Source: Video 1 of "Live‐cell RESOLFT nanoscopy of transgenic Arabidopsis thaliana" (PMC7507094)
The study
The authors made Arabidopsis plants expressing rsEGFP2-MAP4 (a light-switchable green fluorescent protein fused to the microtubule-binding domain of mammalian MAP4, UBQ10 promoter) and test RESOLFT, a low-light super-resolution scanning method, on living green tissue.

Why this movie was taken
It is a time-lapse with imaging settings changed to shorten the frame time and follow fast movement of single filaments. It shows cortical microtubules in a leaf epidermis cell; leaf discs from ~21-day-old plants were mounted in PBS without a drug or other treatment. There is one panel and one channel: rsEGFP2-MAP4 marks microtubules, shown in a black-red-yellow colour scale (brighter = more signal). The text gives ~7 s per RESOLFT frame, 40 nm pixels and a 9 × 6.4 µm field. The printed scale bar is 500 nm, which would make the field about 4.5 × 3.2 µm; this mismatch is unresolved. No clock is printed, total duration is not stated, and many file frames are repeats.

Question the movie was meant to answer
What do individual cortical microtubules do over time, and can they be followed at this resolution and frame rate?

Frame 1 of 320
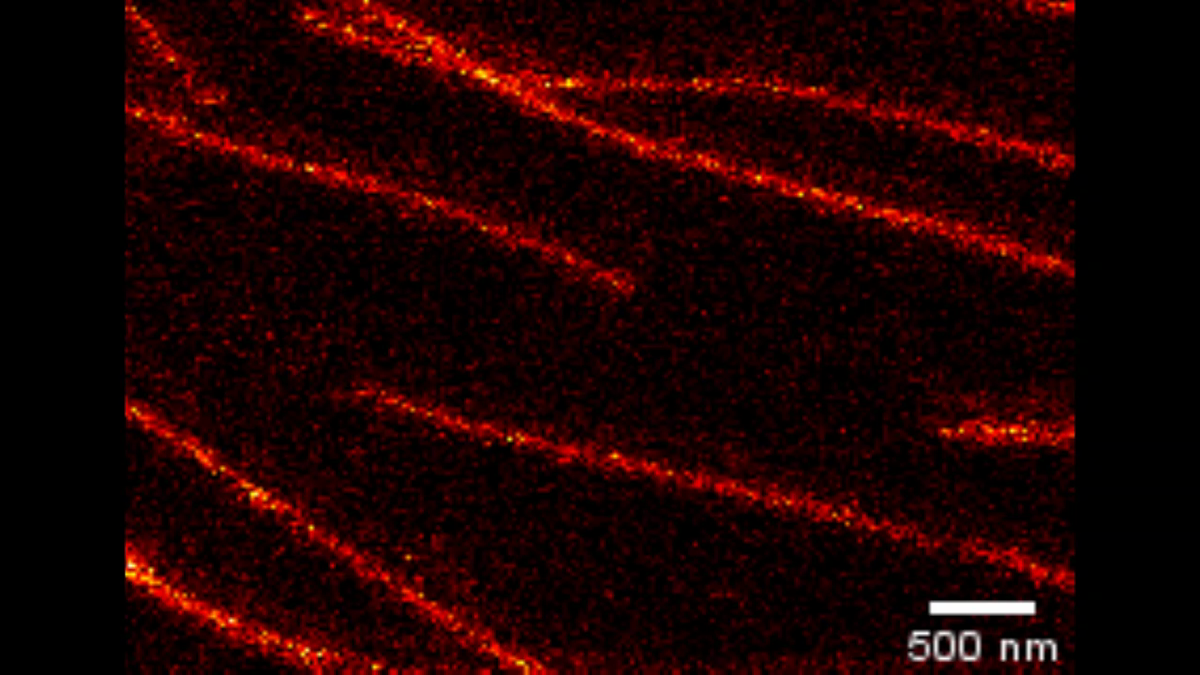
Cortical microtubules in this leaf epidermal cell form a sparse, roughly co-aligned array, with most filaments running along a similar oblique axis. In plant cells such microtubules lie just under the plasma membrane, attached along much of their length, where they guide cellulose synthase and so influence how the wall resists expansion. They have no centrosome: new ones usually arise from γ-tubulin complexes on existing microtubules. Plus ends switch between growth and shrinkage, while released minus ends tend to lose tubulin slowly, so a filament can treadmill; katanin severs filaments and MAP65 proteins bundle them.

rsEGFP2-MAP4 binds along the lattice, so it reports where polymer is but not its polarity, and MAP4 binding may itself somewhat stabilise or bundle microtubules.

Two long microtubules show ends inside the field, one pointing into the central gap and another beginning below it, and a shorter segment ends near the opposite side. These are the places to watch for growth or shrinkage, although an end could also be a filament leaving the focal plane. Near the top, strands converge and a thinner, curved one departs at a shallow angle, which fits either a bundle splaying apart or a branch. One frame cannot tell which ends are dynamic.

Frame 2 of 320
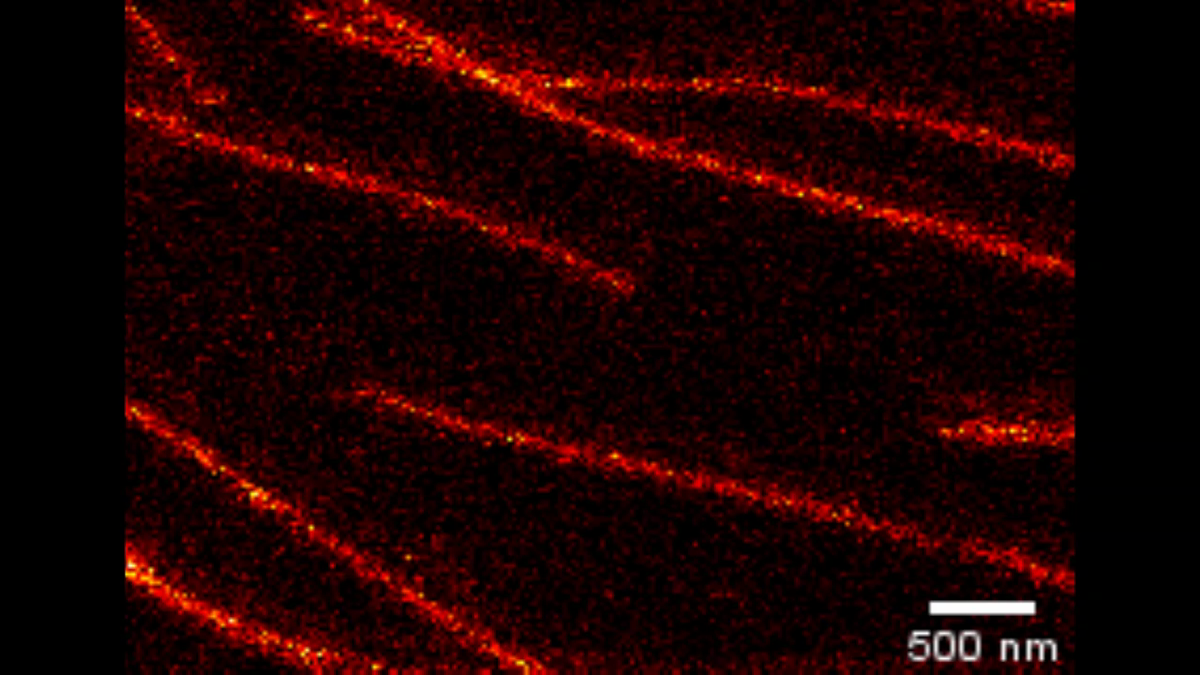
The microtubules show no change over this interval, and this says nothing about their stability: even the grain of rsEGFP2-MAP4 signal along each filament and in the background is the same, so this is almost certainly the same scan repeated, not a new look at the cell. The free ends facing the central gap and the short segment's end therefore cannot yet be called paused, growing or shrinking.

In other Arabidopsis epidermal studies, cortical plus ends typically grow at a few micrometres per minute and shrink faster, whereas released minus ends lose tubulin much more slowly. Over one real ~7 s scan, a growing plus end would advance by a few hundred nanometres, many 40 nm pixels, so it should stand out once a new scan appears; slow minus-end loss would probably need several scans.

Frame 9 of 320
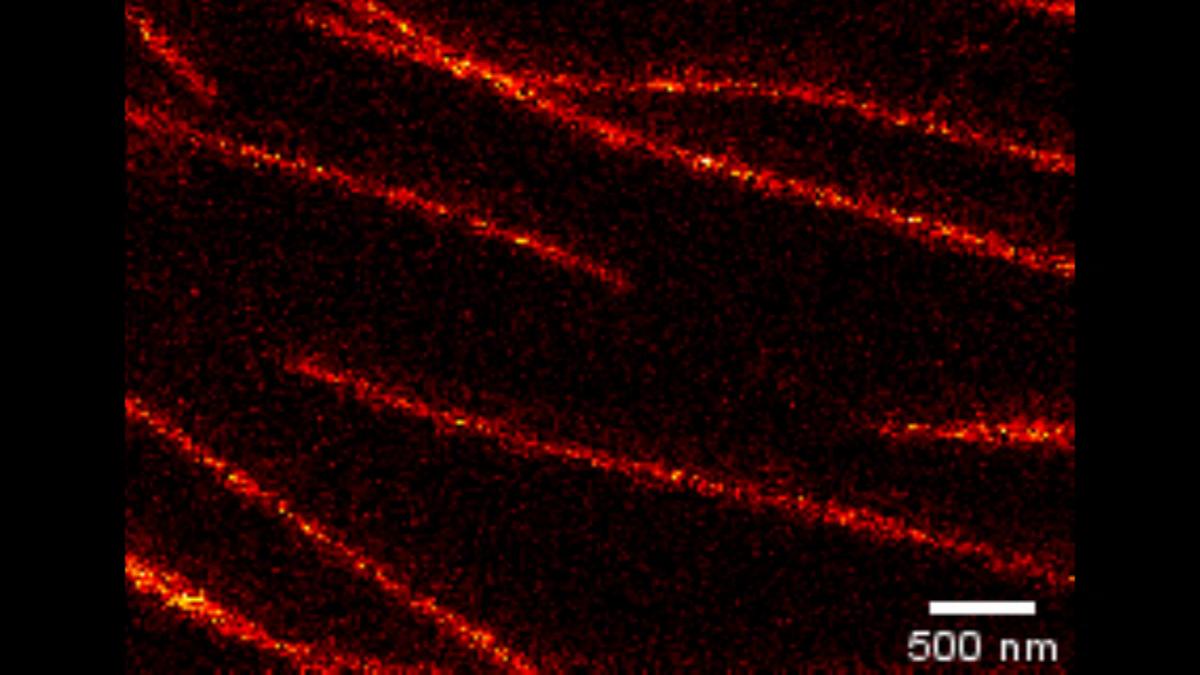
Two microtubules are now growing: the lower long filament has extended its free end beneath the central gap, and the short segment has lengthened toward the middle of the field. Each gained about 0.3 µm by the printed bar, or about 0.6 µm by the stated field size. The grain has changed too, so this is a new scan. If only one ~7 s scan separates the views, that is roughly 2.5 to 5 µm/min, within the range known for plant plus ends. Both are therefore probably plus ends adding GTP-tubulin, with rsEGFP2-MAP4 binding the new lattice, and they point the same way.

The older parts of both filaments keep their paths, as expected for membrane-attached polymer, though lengthwise sliding is not excluded because their other ends lie outside the field.

The upper filament's end facing the gap barely moved. It could be a paused plus end or a slow minus end; this interval cannot decide. The splayed strands near the top also persist.

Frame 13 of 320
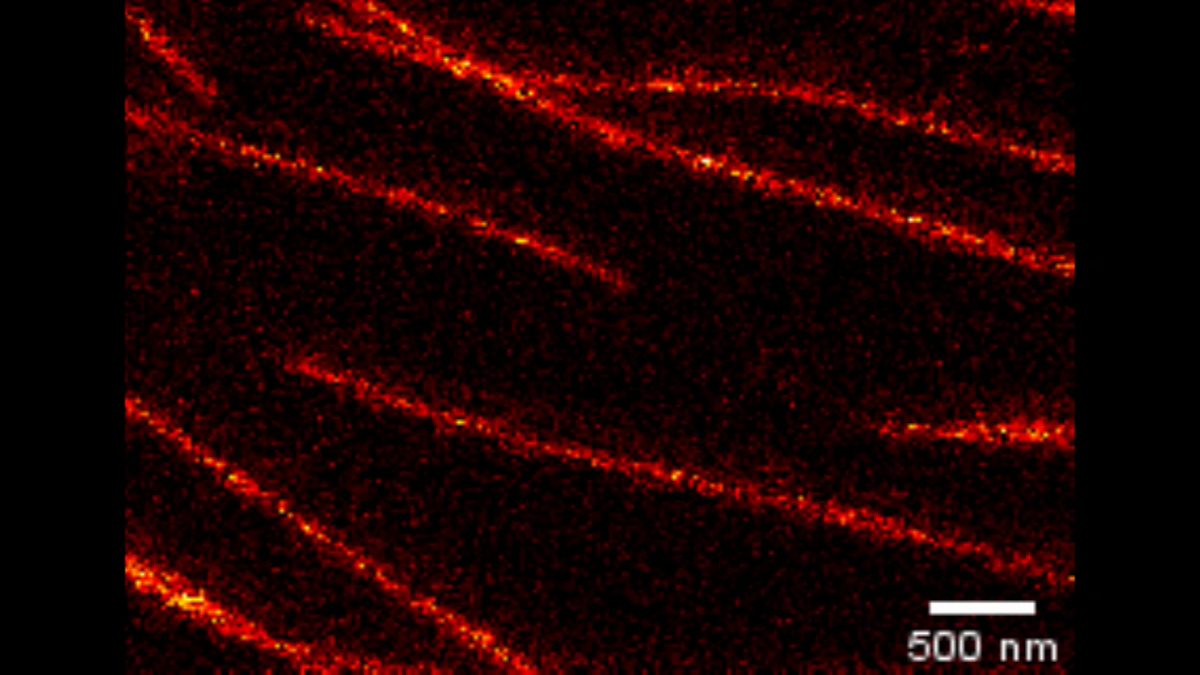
The microtubules show no new behaviour here. The rsEGFP2-MAP4 grain is identical along every filament and in the background, so this is almost certainly the same scan held on screen. The lower long filament and the short segment therefore cannot be called paused, and the still end of the upper filament gains no extra evidence of stability. The earlier growth estimate still rests on a single step.

The layout does set up a test. If the short segment keeps growing along its present line, it should meet the lower long filament at a shallow angle, after roughly 1.8 µm by the printed bar (about twice that by the stated field size). In other plant epidermal cells, shallow encounters often end in zippering, with the newcomer bending alongside and MAP65 proteins helping to crosslink the pair, while steep ones more often cause crossover or catastrophe. If both growing ends are plus ends, such a bundle would be parallel.

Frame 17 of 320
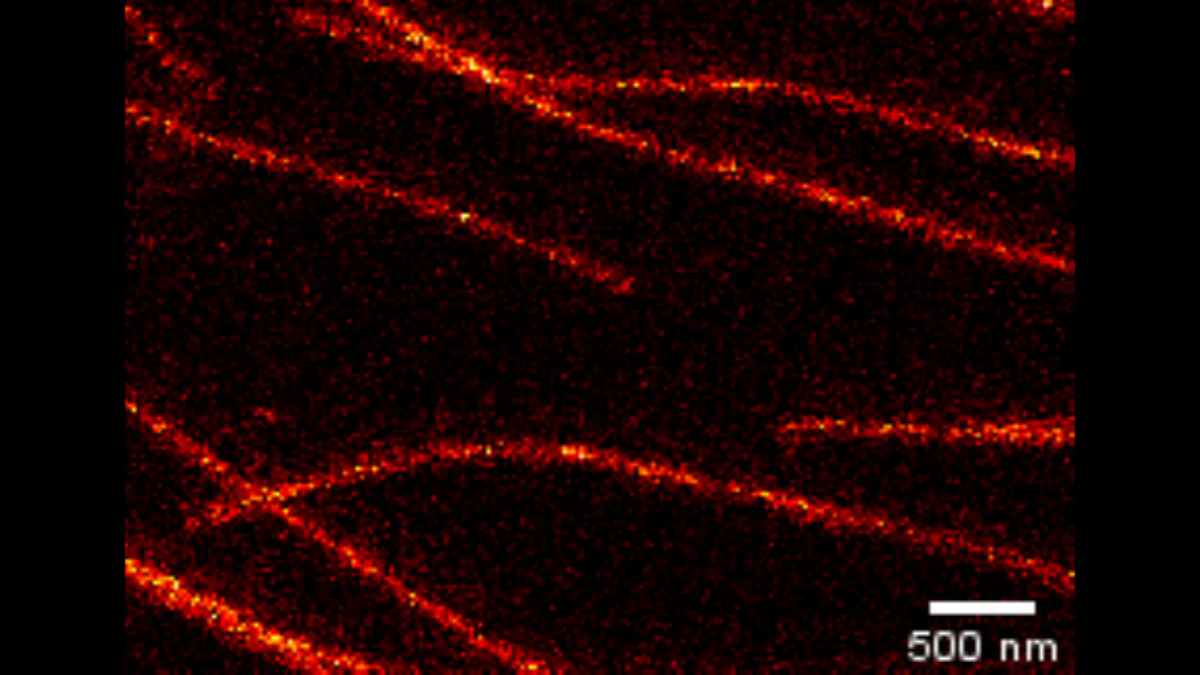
The lower long microtubule has swung its leading end sideways while still growing, and now crosses its neighbour at roughly 50°. Its far half keeps its path, but the part toward the tip is bowed, so that stretch was probably not yet tethered to the membrane. That corrects my earlier assumption that it was attached. Cytoplasmic flow or thermal bending could move such a free end; in other Arabidopsis work, CLASP helps hold growing ends to the cortex. A faint fleck near the old tip may be the end caught mid-swing by the scan.

Along its curve the filament gained about 0.5 µm by the printed bar, and the short segment gained a similar length, so both plus-end assignments are strengthened. The neighbour shows no break, but overlap does not prove contact, and this crossover came from sweeping, not growth along a track.

The upper filament's end still hardly moves, favouring a pause or a slow minus end. The bend also makes the predicted shallow meeting with the short segment less certain.

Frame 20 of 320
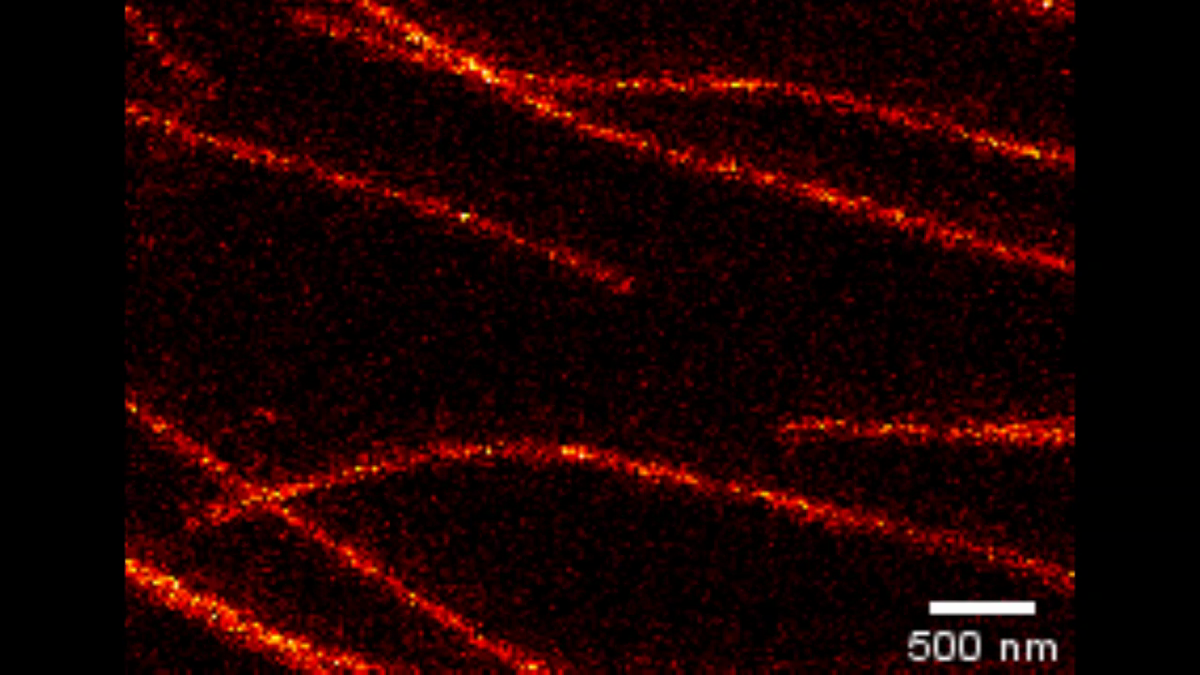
The microtubules show no new behaviour here: the rsEGFP2-MAP4 grain is unchanged along every filament, so this is almost certainly the same scan held on screen. The bowed filament's crossover therefore cannot yet be called stable, nor can either growing plus end be called paused.

The bend sets up the next test. A microtubule is stiff, so if the swung portion is still free it should straighten or move again, whereas a curve that persists through new scans would suggest that linkers have pinned it to the membrane or to the neighbour it crosses. In other Arabidopsis epidermal cells, katanin often cuts at crossovers, usually the overlying, newer filament, so a gap appearing there would be informative.

The short segment is wider and brighter away from its tip, near the edge of the field. Its growing end may therefore be a single microtubule extending beyond a partner it overlaps, though one scan cannot establish that.

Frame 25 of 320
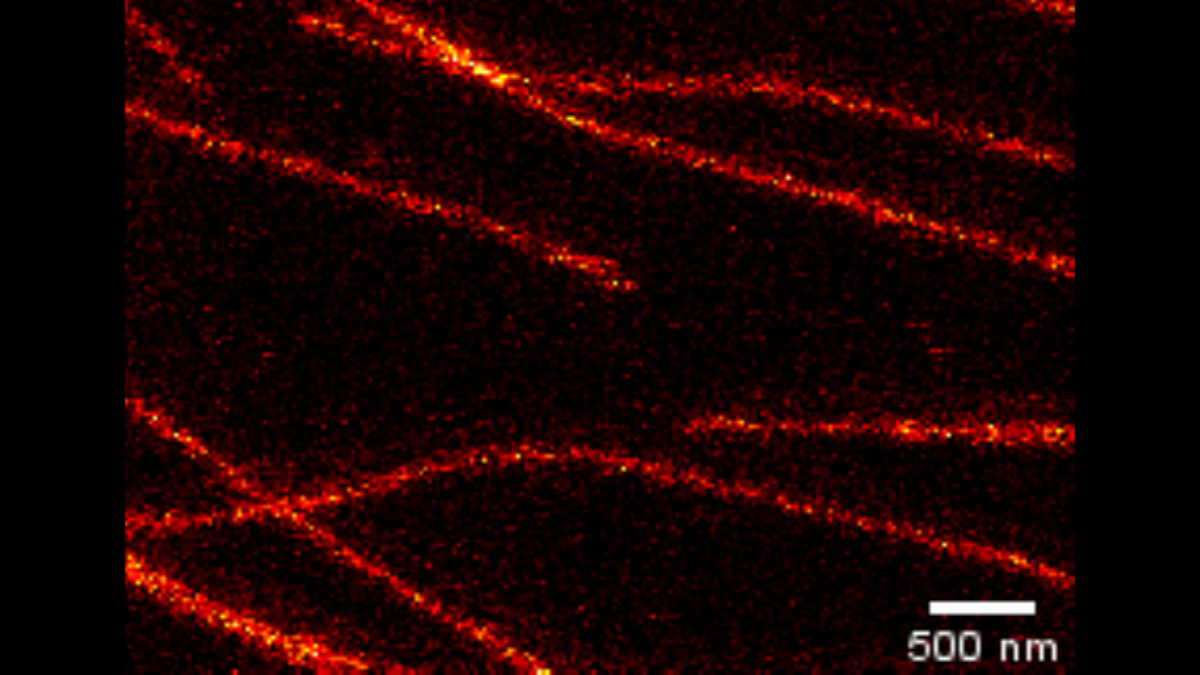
Both growing microtubules keep elongating, and the lower one now looks partly held rather than free. The short segment gained about 0.45 µm by the printed bar (about twice that by the stated field size), close to its previous step, which suggests steady plus-end growth. The lower filament grew past its neighbour and out of the field, so its gain of at least 0.3 µm is only a minimum, and its tip can no longer be followed.

Its bow persists in this new scan but has shifted slightly, sliding the crossover along the neighbour, and the leading stretch has flattened. Complete pinning is therefore unlikely; new contacts near the tip may be forming while the middle still flexes. Neither filament shows a severing gap, and the earlier fleck is gone, consistent with a mid-swing tip.

The upper filament's end remains in place but looks forked, perhaps from sideways movement during the scan or two closely paired ends. The short segment shows one isolated bright spot ahead of its brighter portion, with weaker signal between them, so this scan does not show a partner microtubule extending along it.

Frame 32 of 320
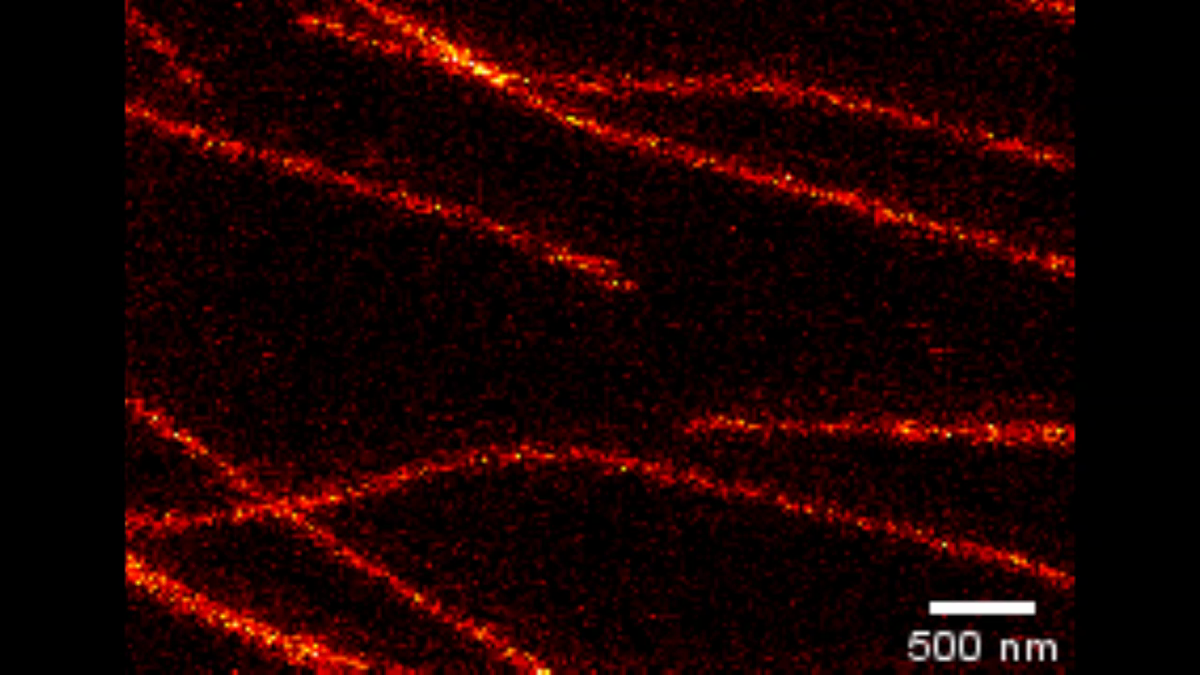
The microtubules show no new behaviour here: the rsEGFP2-MAP4 grain is unchanged throughout, so this is almost certainly the same scan held on screen. The upper filament's forked end and the lower filament's bow therefore gain no support as lasting structures.

New scans have so far appeared at a spacing that fits about eight file frames each, supporting the assumption that each growth step spans one ~7 s scan. The short segment's latest step then corresponds to roughly 4 µm/min by the printed bar, or nearly 8 by the stated field size. Both are plausible for a plant plus end: one study of Arabidopsis epidermal cells measured 7.4 ± 1.4 µm/min (PMC5443160), so growth rate alone cannot settle the scale.

The shallow meeting I predicted now looks less likely. On its present line, the short segment would pass the crest of the bow about 0.1 µm away by the bar (0.2 by field size). MAP65 crosslinks span only about 25–30 nm in other work, so bundling would require one filament to bend or drift toward the other.

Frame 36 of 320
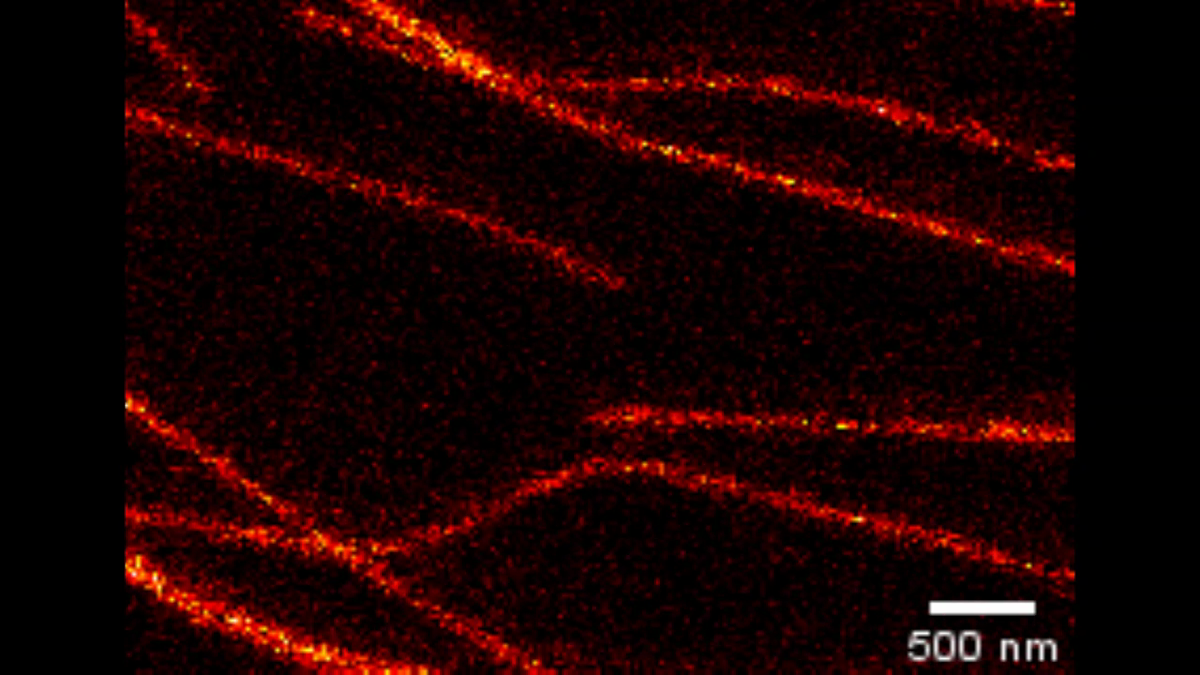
The lower long microtubule is still flexing between steadier regions. In this new scan its stretch behind the leading part has sagged by roughly 0.25 µm by the printed bar (twice that by the stated field size), while the visible leading stretch at the field edge and the older half barely moved. The smooth bow has become an S, with little extra length needed. This supports my guess of new contacts near the tip with a loose span behind it. Cytoplasmic flow or attraction to the neighbour could have moved that span.

It now meets that neighbour at a shallower angle, overlapping along a short stretch. This could be the start of bundling, but overlap cannot show crosslinking. No severing gap is visible.

The short segment grew another ~0.45 µm by the bar, and its tip passed the bow's crest ~0.25 µm away, so that encounter was missed. Its brighter part near the field edge keeps its position while the tip advances, which fits overlap with a partner that is not growing. The upper filament's fork is gone, favouring a transient sideways movement over paired ends.

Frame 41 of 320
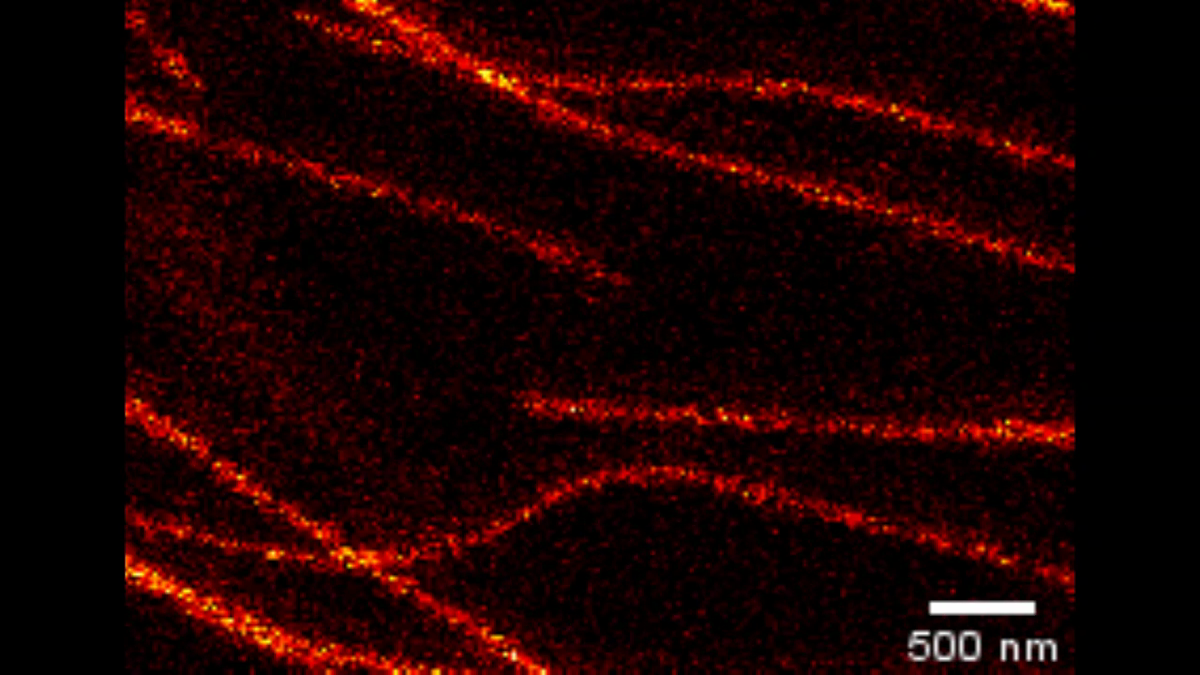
The lower long microtubule is still bending between held regions. In this new scan its older half and the stretch at the field edge stay nearly in place, while the span rising from the crossover sags another ~0.1 µm by the printed bar (twice that by the stated field size), and the crest rounds and shifts back toward the older half. The S shape therefore persists but is not fixed. The overlap with the neighbour has slid slightly along it rather than lengthening, which gives no support to progressive zippering. No severing gap shows.

The short segment's plus end gained about 0.33 µm by the bar, somewhat less than before. Single-step variation is expected from tubulin addition, so this is not yet a pause.

The upper filament's end holds position but looks frayed again, which fits repeated small wobbling of a loosely held tip.

A diffuse rsEGFP2-MAP4 haze has appeared between the upper filament and the crossing neighbour. It is probably unbound marker in cytoplasm moving in beneath the cortex, though out-of-focus background is possible. Such flow could help push the loose span.

